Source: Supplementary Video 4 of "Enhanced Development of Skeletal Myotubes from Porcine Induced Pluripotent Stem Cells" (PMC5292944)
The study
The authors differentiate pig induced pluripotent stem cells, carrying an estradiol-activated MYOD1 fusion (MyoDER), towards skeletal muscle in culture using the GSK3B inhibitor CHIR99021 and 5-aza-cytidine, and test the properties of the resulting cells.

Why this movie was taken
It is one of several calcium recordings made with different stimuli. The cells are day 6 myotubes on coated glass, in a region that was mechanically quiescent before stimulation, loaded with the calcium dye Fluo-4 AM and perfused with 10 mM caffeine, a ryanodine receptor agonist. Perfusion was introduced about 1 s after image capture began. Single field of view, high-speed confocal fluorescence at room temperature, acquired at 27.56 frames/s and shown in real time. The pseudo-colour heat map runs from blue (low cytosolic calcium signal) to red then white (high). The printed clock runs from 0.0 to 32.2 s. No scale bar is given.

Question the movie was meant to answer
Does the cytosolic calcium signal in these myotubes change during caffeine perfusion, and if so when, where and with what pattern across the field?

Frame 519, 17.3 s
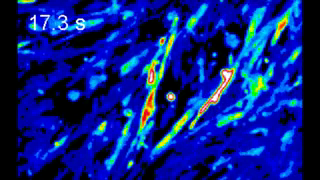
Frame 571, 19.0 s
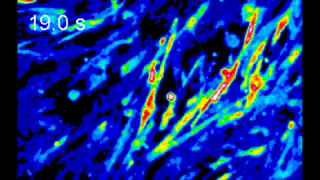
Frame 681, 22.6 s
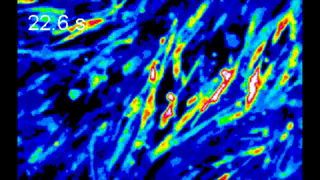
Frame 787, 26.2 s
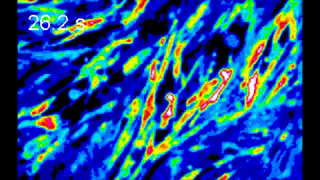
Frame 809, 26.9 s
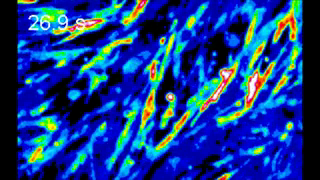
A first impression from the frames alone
The triangular 1 Hz cell seems to own, or be coupled to, a long thin branched process that lights up only when it fires. Seen: in sampled frames where the triangular body is strongly raised (16.5, 18.4, 21.0, 23.9, 24.8, 28.4, 29.3 s), a thin branched trace also appears some distance away, crossing the long thin cell. In several of these frames a faint diagonal strand leads back toward the triangle. The trace is absent or barely visible when the triangle is dim (17.3, 19.2, 22.9, 25.8, 28.0 s). The notes mention 'a thin process' only once. Inference: either this is one multipolar cell whose signal travels into long branches, or it is a separate thin cell firing in step with it. A compact body with fine branches is unlike the surrounding spindles, so it may be a stellate or neuron-like non-myogenic cell, or a branched myotube. Cell identity cannot be read from calcium alone.

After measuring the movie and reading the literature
A branched cell pulses crosswise through pig myotubes
In one culture of pig muscle cells treated with caffeine, a small triangular cell and a long thin branched process lying across its neighbours brightened together in 13 of 13 calcium pulses, so they are probably one branched cell (or two tightly joined ones) whose type was not tested.

What cannot be settled comes first: no stain, dye fill, voltage or raw data exists for this cell, so its type, its membrane continuity and how its signal spreads are untested. Everything below concerns one cell in one movie.

The first reader's suspicion about the link holds. After the caffeine wave fades, a small triangular cell begins to pulse at about 16 s and gives 13 pulses, with intervals shortening from about 1.6 to 1.0 s. A thin strand runs from it under or over other cells, crosses a long thin cell and bends to the frame edge. The far branch joins 13 of 13 pulses and has no pulse of its own. Its correlation with the triangle is 0.92; among 225 other bright points in the field the best is 0.39. Seeds at either end redraw the same outline, including a lower tail and right foot the reader had not listed.

Some measurements are less tidy. Correlation falls to 0.46-0.65 where the strand crosses other cells, and one crossing region rises in only 12 of 13 pulses. Elsewhere a seed at a right-hand myotube lights up many cells at once, so correlation alone cannot prove a single cell. One frame listed as dim, 25.8 s, is really the start of a pulse.

Display, motion and drift do not explain it: the figure appears in red and green separately, drift is at most 0.2 px and the difference image has one sign.

Having a thin process that shows only during pulses is not special. Other cells here have them, but all 28 strongly matched remote point pairs run within 36 degrees of the fibre axis. This cell is the exception, lying nearly crosswise with the largest crosswise reach in the movie. No like unit was found in 3 other movies, two of which are weak controls.

The likeliest account is one multipolar cell, or two tightly joined, excited as a unit. Onset agrees within about one sample and shows no resolved wave; voltage spread is inferred. A misaligned branched myocyte is the plain choice, given similar response timing, in-step processes on neighbours and the paper's uniform myosin statement. A neuron-like cell remains possible. Weak coupling to the crossing cell is unproven: a separate myotube gives stronger correlations of opposite sign.

The paper reports asynchronous oscillations and plots only whole-field caffeine signal. Branched muscle cells sharing a calcium event are known in dystrophic mouse fibres. What remains new is this single example.

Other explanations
1. Neuron-like or other non-muscle cell (about 15%; identity question). For: shape; neurobasal-based medium; neurons and myotubes co-arise in another culture (PMC4672046); cultured neurons respond to 10 mM caffeine (PMC9795003). Against: uniform myosin statement; thin in-step processes are common here; response not distinctive. Needed test, not possible: MyHC and TUBB3 staining.
2. Two cells joined by gap junction or synapse (about 12%). For: strand passes over or under others; r dips there. Against: r recovers to 0.92 beyond, no resolved lag. Needed, not possible: dye fill or uncoupler.
3. Independent cells with similar rates (under 2%). Against: 13/13 with no extras; best of 225 other points is 0.39.
4. Display threshold, compression or light spill (under 3%). For: palette exaggerates on/off look. Against: visible in separate channels, remote, thin, tied to irregular pulses. Needed, not possible: raw data.
5. Motion (about 2%). Against: checks.
6. Additional weak coupling to the crossing long thin cell (about 10%). For: r=0.35-0.50 over most of its length; onsets 9/13 against 4.9 expected, p=0.04, uncorrected. Against: 4 of 13 triangle onsets are unmatched; the thin cell has extra pulses; 7 points on a separate far-right myotube reach -0.44 to -0.51, stronger than the thin cell's 0.39 in the same test. Not established.

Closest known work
PMC4425971 (opened, passages): nearest physiology. Calcium transients in trunk and branches of malformed dystrophic mouse fibres, smaller in branches. Same: one branched muscle cell sharing a calcium event. Differs: adult diseased fibres, action potentials, no caffeine oscillation.
PMC4672046 (opened, passages): nearest culture. Human pluripotent cells giving neurons with long projections and myotubes together; calcium in myotubes. Differs: neural-induction culture, stained, no pulsing branched cell in the passages returned.
PMC9795003 (opened, passages): 10 mM caffeine raises calcium in neurons, less in dendrites. Differs: neurons only.
PMC5756430 (opened, passages): calcium signalling in human iPSC myocytes; searched words gave nothing on a branched cell.
PMC5292944 (source, opened): asynchronous oscillations after caffeine in this movie.
Left as new: only the single example of a crosswise branched cell pulsing as a unit in this pig culture.

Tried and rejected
Travelling wave along the process: none resolved. Same geometry in three other movies: none found, two of them weak controls. Simple correlated-unit segmentation split this cell at crossings and joined fields in S2, so a gap-tolerant extent was used. First-wave order inside the process is contaminated by brighter neighbours. Coupling to the crossing thin cell not established. The idea that thin intermittent processes are themselves unusual here was rejected: other cells have them, aligned with the fibres.

